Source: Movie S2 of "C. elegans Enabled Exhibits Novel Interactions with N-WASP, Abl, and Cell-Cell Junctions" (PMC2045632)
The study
The authors examine what UNC-34/Enabled and the N-WASP homolog WSP-1, both linked to actin regulation, do in epidermal morphogenesis of C. elegans embryos. They use mutants, RNAi and live imaging of the epidermis, including ventral enclosure, the stage at which epidermal cells normally move towards the ventral midline.

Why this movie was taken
It shows one living embryo carrying the unc-34(gm104) mutation and treated with wsp-1 RNAi; a separate movie shows the wild type. The embryo expresses AJM-1::GFP (white on black), which marks epithelial apical cell-cell junctions and so outlines epidermal cells. Both panels are projections from the same 4D multiphoton recording of the same embryo: ventral view on the left, dorsal view on the right, anterior to the left in each. Frames are 180 s apart; 70 frames, about 3.5 h. No clock or scale bar is printed.

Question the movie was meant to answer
How do the epidermal cells and their junctions become arranged over time on the ventral and dorsal sides of an embryo with both UNC-34 and WSP-1 function reduced?

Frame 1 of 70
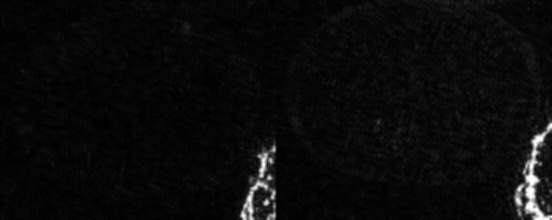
The embryo is at a stage before its epidermis has built detectable apical junctions. AJM-1::GFP shows no cell outlines on either the ventral or the dorsal side, only a faint trace of the embryo's oval contour dorsally and a few weak specks that cannot be assigned to junctions. A brightly outlined neighbour, probably an older embryo, cuts into the posterior corner of the view and shows that the reporter is readily detected once junctions form, so the darkness here most likely reflects young age, though weak transgene expression is not yet excluded.

In wild-type embryos, epidermal cells are born on the dorsal and lateral surface in rows. Dorsal cells interdigitate and later fuse, while ventral cells extend actin-rich protrusions over the neuroblasts, meet their contralateral partners at the midline and seal the body before actomyosin-driven elongation. AJM-1, with its partner DLG-1, gathers into a belt around each cell's apex, just basal to the cadherin–catenin complex.

UNC-34/Enabled promotes actin filament elongation, and WSP-1/N-WASP activates branched nucleation through Arp2/3. Reducing both tests whether these two routes to actin assembly share the work of driving migration and matching junctions. Nothing in this frame yet bears on that.

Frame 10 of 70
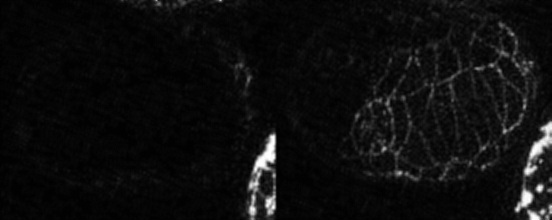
The dorsal epidermis is now assembling its apical junctions, and over about 27 minutes a recognisable sheet emerges. AJM-1::GFP first appears as faint streaks between anterior dorsal cells, then at the posterior end, and by frames 7–9 outlines a patch of cells across the mid and posterior dorsum. The belts are still beaded and brightest at some vertices, probably because junctional clusters are still being recruited and merging. This settles the earlier doubt: the embryo was young, not lacking the transgene.

Many dorsal cells are elongated across the body axis, with borders running between two longitudinal junction lines, probably the dorsal–seam boundaries. That suggests dorsal intercalation is at least well advanced, so reducing UNC-34 and WSP-1 has blocked neither junction assembly nor transverse elongation here.

The ventral side remains bare apart from junctions at the posterior margin and a faint line along one flank. The epidermis therefore still lies dorsolaterally, so enclosure cannot yet be judged.

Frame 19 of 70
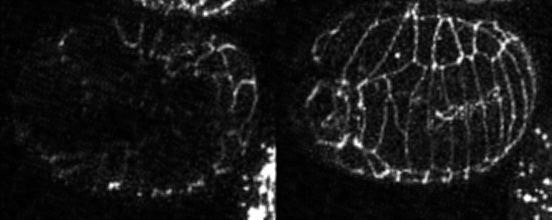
The epidermis is maturing its junctions and spreading, but has not closed over the belly. Between frames 11 and 16, AJM-1::GFP goes from beaded to nearly continuous along the dorsal–seam boundaries, and a row of closed lateral cells, probably seam cells, becomes clear. Dorsal cells now span most of the width between these boundaries, so intercalation looks largely complete despite reduced UNC-34 and WSP-1. The front of the dorsal sheet moves headward by roughly a tenth of the embryo's length while the tail end stays put, so the sheet stretches over the head, where new junctions also appear. A slight roll moves one seam row toward the flank.

From about frame 13, a beaded longitudinal line crosses the dorsal cell borders. It is probably the apical midline of the intestinal primordium showing through the projection, since AJM-1 also marks gut junctions.

Ventrally, patchy junctions and partial cell outlines appear along both flanks, leaving a wide unsealed space, presumably over neuroblasts. Some advance is possible, but newly assembled junctions would look similar, and actin-rich protrusions ahead of them would be invisible. A migration failure cannot yet be called.

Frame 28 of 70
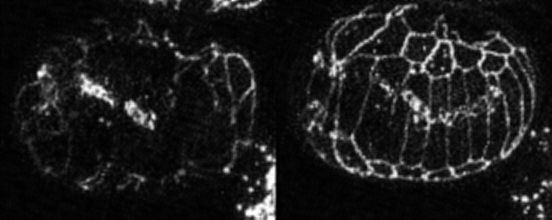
The ventral epidermis advances only partway, then turns back. Borders reach inward from both flanks until about frames 22–25, when their visible ends lie a little under halfway to the midline. By frames 27–28 they are short and kinked, and no midline seam forms. In the companion wild-type movie, ventral borders cross from flank to midline in about 30 minutes, so this is a stall rather than an early stage. The front of the dorsal sheet, which had been moving headward, also stops at about frame 25 and starts back toward the tail, and one seam row draws in toward the dorsum. The turn on several sides suggests that the whole sheet is starting to retract, perhaps because contraction is not balanced by ventral attachments, though some rolling could contribute.

Dorsally, a wedge-shaped anterior cell loses one border between frames 25 and 28, leaving fragments between intact neighbours. Probably it has fused with that neighbour, an early step toward the dorsal syncytium, so differentiation continues without closure.

Inside, AJM-1 concentrates from frame 22 into two bright aligned segments, probably the pharyngeal and anterior gut apical surfaces, supporting the earlier gut interpretation. Organ polarization therefore proceeds despite reduced UNC-34 and WSP-1.

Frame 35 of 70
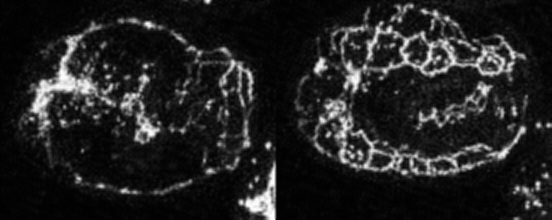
The open ventral epidermis is retracting towards the dorsum. From frame 31 the short, kinked flank borders give way to smooth, nearly continuous AJM-1 arcs curving around the unsealed belly, probably the pulled-back free margin of the sheet. Ventral cells bunch into small outlines beside the seam rows, seam cells become compact and rounded, and the front of the dorsal sheet slides tailward. Actomyosin contraction with no midline partner to pull against would do this, so enclosure has failed, and the body stays oval.

Dorsally, the cells fuse quickly. Most borders disappear within about 15 minutes, between frames 29 and 33, anterior ones first, leaving fragments posteriorly, while the seam boundaries persist. This supports the earlier fusion reading. In other embryos, wsp-1 RNAi delays these fusions (PMC5612239), so fusion here either needed little WSP-1 or used what the RNAi left.

The digestive tract also joins up. A thin AJM-1 strand bridges the pharynx and gut by frame 30, probably valve cells, and by about frame 33 the pharynx meets head junctions, perhaps through arcade cells. A branch to the flank margin is more likely the retreating head epidermis crossing it in projection. AJM-1 puncta also multiply around the pharynx from about frame 30.

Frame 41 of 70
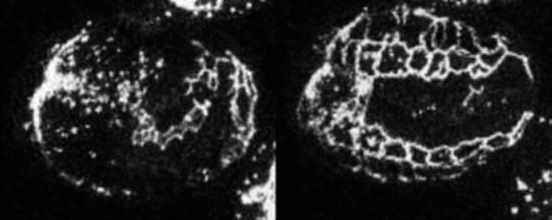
The unsealed epidermis keeps drawing toward the dorsum while internal organs settle or bulge ventrally. From frame 37 to 41 the smooth margin on the belly thins and breaks, one flank's arc almost disappearing, as junctions ventral to both seam rows come into the dorsal view. The intestinal apical surface goes the other way, fading dorsally and resolving ventrally into a curved, zigzag double line. A focus shift alone would not easily explain opposite movements, and rolling should not carry both flanks dorsally. Probably actomyosin tension pulls the sheet off the belly and lets the gut push into the gap.

The last posterior dorsal fragments clear, leaving one large syncytium. A transverse border at its anterior edge persists and straightens, probably separating hyp7 from head epidermis, so fusion remains selective. AJM-1 thickens along the anterior margin, probably as head cells bunch there. Seam cells remain closed and compact, and the body does not lengthen, so junctions hold but elongation does not follow.

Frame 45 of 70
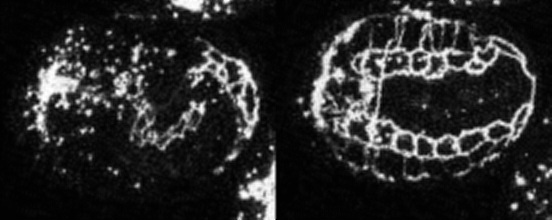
The detached epidermis is gathering into a dorsal cap, its edge drawing in around most of the body. The AJM-1 arc along one flank of the belly breaks into specks by frame 43 and the head arc shortens. Meanwhile ventral epidermal cells unfold into dorsal view, their thin transverse borders linking the seam rows to the edge. The anterior margin moves backward as the outline closes around the tail by frame 44. Retreat from both flanks and the head argues against simple rolling or tilting and fits actomyosin tension in a sheet without a ventral anchor.

Head cells crowd into a bright, tangled anterior band, while the border at the front of the syncytium becomes straighter and shifts backward, probably under tension. Seam cells stay closed and adherent, so the failure lies in sealing rather than in holding junctions together.

The gut completes its shift toward the belly. Its posterior end, a short ladder-like piece that still showed through the dorsal syncytium, fades there by frames 43–44, while the whole apical line stays visible from the ventral side.

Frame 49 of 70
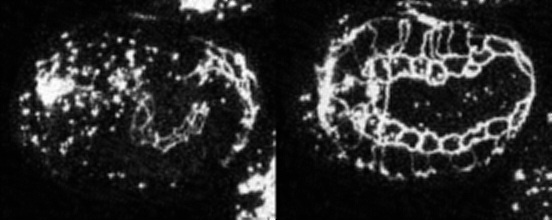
The unanchored epidermis continues to tighten into its dorsal cap, now mostly at the front and between the seam rows, at nearly the same pace as before. The seam rows draw together by about a sixth in 12 minutes. The border in front of the dorsal syncytium shortens by up to a fifth while shifting backward and turning more squarely across the body. Probably circumferential actomyosin tension, which helps lengthen an enclosed wild-type embryo, here narrows an open sheet instead. Along one flank, ventral cells keep long, thin borders to a nearly stationary margin, so their junctions withstand the pull.

The head epidermis loses its last arc on the ventral side by about frame 47. AJM-1 there condenses into a dense mass, probably the anterior pharynx or mouth-forming cells, amid scattered puncta that could be junction remnants or small sensory-organ junctions. The gut's zigzag double line is essentially unchanged, so its apical polarity survives the epidermal collapse.

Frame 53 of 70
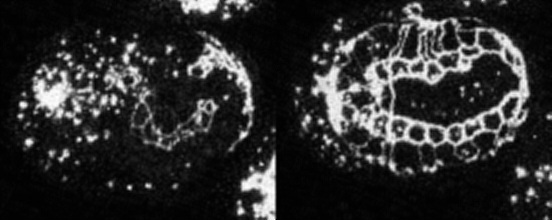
The open epidermis keeps tightening, and the tail end now contributes strongly, so the cap shortens along the body as well as curling dorsally. The AJM-1 margin moves back at the head and forward at the tail, reducing the cap's length by about 7% and the dorsal syncytium's by about 12%. Posterior seam cells on one flank crowd forward. On the other, the rearmost seam cell turns from edge-on to face-on as its row shifts dorsally, while the ventral-side margin withdraws around the tail. A slight roll may add to that shift, but not to shortening from both ends. Probably tension still acts in the sheet, with no closed tube to convert it into elongation.

The border in front of the syncytium no longer clearly shortens, but behind it the seam rows still draw together by about a tenth, so narrowing continues along the trunk. Seam outlines stay closed as cells change shape, showing that junctions accommodate the strain.

The gut's apical double line persists, with a small loop now clearer at one end, perhaps a local widening or a changed viewing angle.

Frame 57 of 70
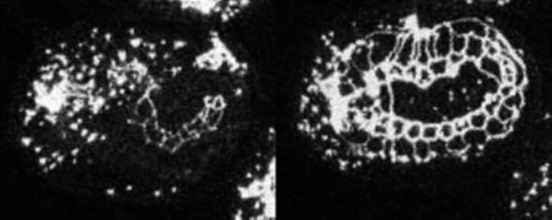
The posterior epidermis is now sliding off the tail and onto the dorsal side, which makes this the most active part of the collapse. Over about 12 minutes the AJM-1 margin around the tail shortens steadily on the ventral side and is gone by frame 57, apart from a dense cluster at one posterior flank, perhaps bunched ventral or rectal cells. Dorsally, small tail cells turn face-on, and by frames 56–57 they form a crowded file joining the two seam rows.

The dorsal syncytium shortens by roughly a sixth, almost entirely from its posterior end, because the border in front of it stays put. Probably tension pulls the free tail edge forward and compresses the syncytium and its neighbours. Tilting could help expose the tail, but the gut's posterior loop shifts slightly tailward as the epidermis moves forward, so the sheet seems to slide over the internal organs. Outlines stay mostly closed despite this crowding, so cell-cell adhesion still holds.

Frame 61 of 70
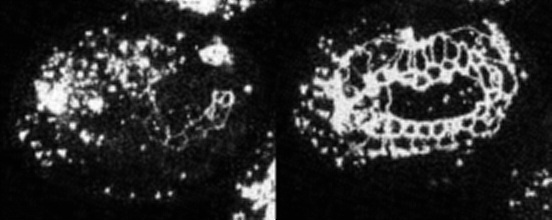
The posterior epidermis keeps folding onto the dorsum, now by compressing its cells as well as sliding. The dorsal syncytium loses roughly another tenth of its length, and about a fifth of its visible area, with the shortening at the tail end while the border in front of it stays nearly fixed. Its posterior bulge flattens as the rearmost seam cell on one flank shrinks from a broad outline to a narrow wedge. Neighbouring ventral cells narrow along the body and stay elongated across it, and on the other flank they flatten between the seam row and an advancing margin. This fits continued tension along an unanchored edge, although curling away from view would also make marginal cells look narrower.

Around frames 59–60, AJM-1 thickens along the posterior margin, probably as the free edge bunches or folds. Some outlines beside it become speckled by frame 61, so local junction damage is possible, but overlap in the projection could look similar. Most seam outlines remain closed.

Ventrally, the posterior cluster rounds up and the gut loop shifts slightly tailward again, supporting the earlier view that epidermis and gut are moving apart.

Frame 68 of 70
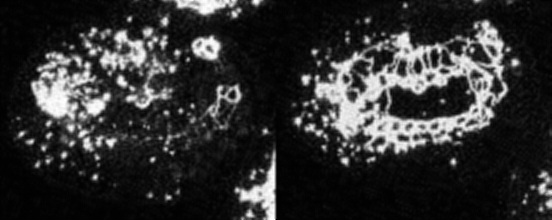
The epidermal cap is still tightening, but more slowly, and more by squeezing its own cells than by shortening the dorsal syncytium, which loses about 7% of its length in 21 minutes. Seam apices flatten along one flank, while ventral cells on the other crowd into narrow transverse strips. At the tail, AJM-1 borders converge from frame 65 into a thick band as the margin withdraws from one posterior corner. Actomyosin tension is probably meeting growing resistance from packed tissue. Most outlines remain closed, although overlapping folds could hide local breaks.

The internal organs rearrange more. The gut's curved apical line breaks up around frames 62–63. By frames 66–68 a faint dotted line instead runs from the tailward-shifting loop toward the head, and a compact hook has formed at mid-body. The gut is probably bending or shifting in depth, though local junction loss cannot be excluded. The posterior cluster opens into a ring while drifting headward with the posterior epidermis, suggesting cells around a lumen, perhaps rectal and still attached to that epidermis, which makes bunched ventral epidermis less likely.

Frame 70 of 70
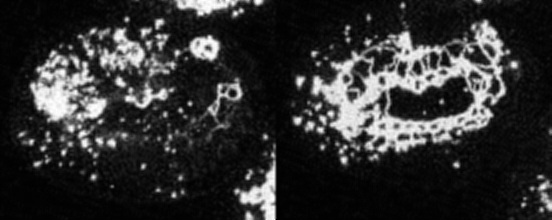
The epidermal cap has almost reached a standstill: over these six minutes the seam rows, the crowded ventral cells and the border in front of the dorsal syncytium hold nearly the same positions. Contractile tension is probably now close to balanced by the resistance of packed tissue. Most outlines remain closed, so the cells still adhere to each other.

Internally, the small mid-body hook opens into a shallow zigzag, and the strand linking it to the anterior AJM-1 mass fades. The faint dotted line toward the tail brightens in places, then dims, so it is more likely drifting through the imaged depth than being dismantled. The posterior ring persists.

Across the movie, this embryo built junctions, elongated and fused its dorsal cells, and polarized its gut, but never sealed its belly. That fits a need for UNC-34 and WSP-1 in ventral migration or sealing, though one doubly depleted embryo cannot separate their contributions, and actin protrusions were not imaged.

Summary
Epidermal cells normally spread from dorsal and lateral positions, using actin-rich protrusions, and seal at the ventral midline before actomyosin tension elongates the body. Here, with UNC-34 and WSP-1 reduced, AJM-1::GFP belts assembled dorsally by 27 min (frame 10). By 54 min (frame 19) they were nearly continuous, dorsal intercalation looked largely complete, and the sheet had stretched toward the head. Ventral borders reached a little under halfway to the midline but never met. From about 72 min (frame 25) both flanks and the front of the sheet turned back.

Between about 84 and 96 min most dorsal cell borders disappeared, probably by fusion, with the last posterior fragments reduced to dots by about 111 min (frame 38). Meanwhile the unsealed epidermis withdrew from flanks and head, forming a dorsal cap by 132 min (frame 45). The tail followed by 168 min (frame 57). Seam and ventral cells then crowded together until movement nearly stopped at 201–207 min. Tension in an unanchored sheet probably drove this. Pharynx and gut formed apical junctions throughout, but the body never elongated.

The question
The movie answers the descriptive question clearly for the dorsal side and well for the ventral side. Dorsally, junctions assemble, cells lie across the body and fuse, and seam rows stay mostly closed while being compressed (frames 10–38, 45–70). Ventrally, flank and head borders advance partway but no midline seam forms (frames 15–28), then the margin retreats to the dorsum (frames 31–57). In the companion wild-type movie, ventral borders cross from flank to midline in about 30 min and stay sealed, so the retreat is abnormal.

It answers the cause only partly. Failed migration, failed midline adhesion and neuroblast defects beneath the sheet remain possible, because neither protrusions nor neuroblasts were visible. One embryo lacking both activities cannot show redundancy or each protein's share; single-loss embryos are needed.

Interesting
1. The tail epidermis held on longest: posterior cells still wrapped the tail at frame 45, yet slid off by frame 57. Posterior cells may have had a temporary attachment or a partial seal. I am confident of the order, less of the cause. Imaging cadherin and actin there, and laser-cutting the tail margin, would test it.

2. The border in front of the dorsal syncytium survived while most borders behind it vanished within about 15 min, even as the sheet deformed. Fusion identity may therefore be independent of closure and mechanical state. The speed is notable because wsp-1 RNAi delays these fusions in other embryos (PMC5612239); the RNAi here may have left some WSP-1. I am fairly sure of the persistence, but fusion is inferred from junction loss. A cytoplasmic mixing reporter and EFF-1 imaging would test it.

3. Ventral AJM-1 puncta multiplied around the head from about frame 30, and a posterior cluster opened into a ring by frame 68, while the gut's apical line rearranged. Uncovered organs may keep forming junctions, the ring perhaps being rectal; the wild-type embryo also forms a dotted cluster at the front of the head. Alternatively, some puncta could be junction debris. Confidence in these identities is low. Sensory-glia, rectal and gut-lumen markers, imaged through depth, would distinguish them.

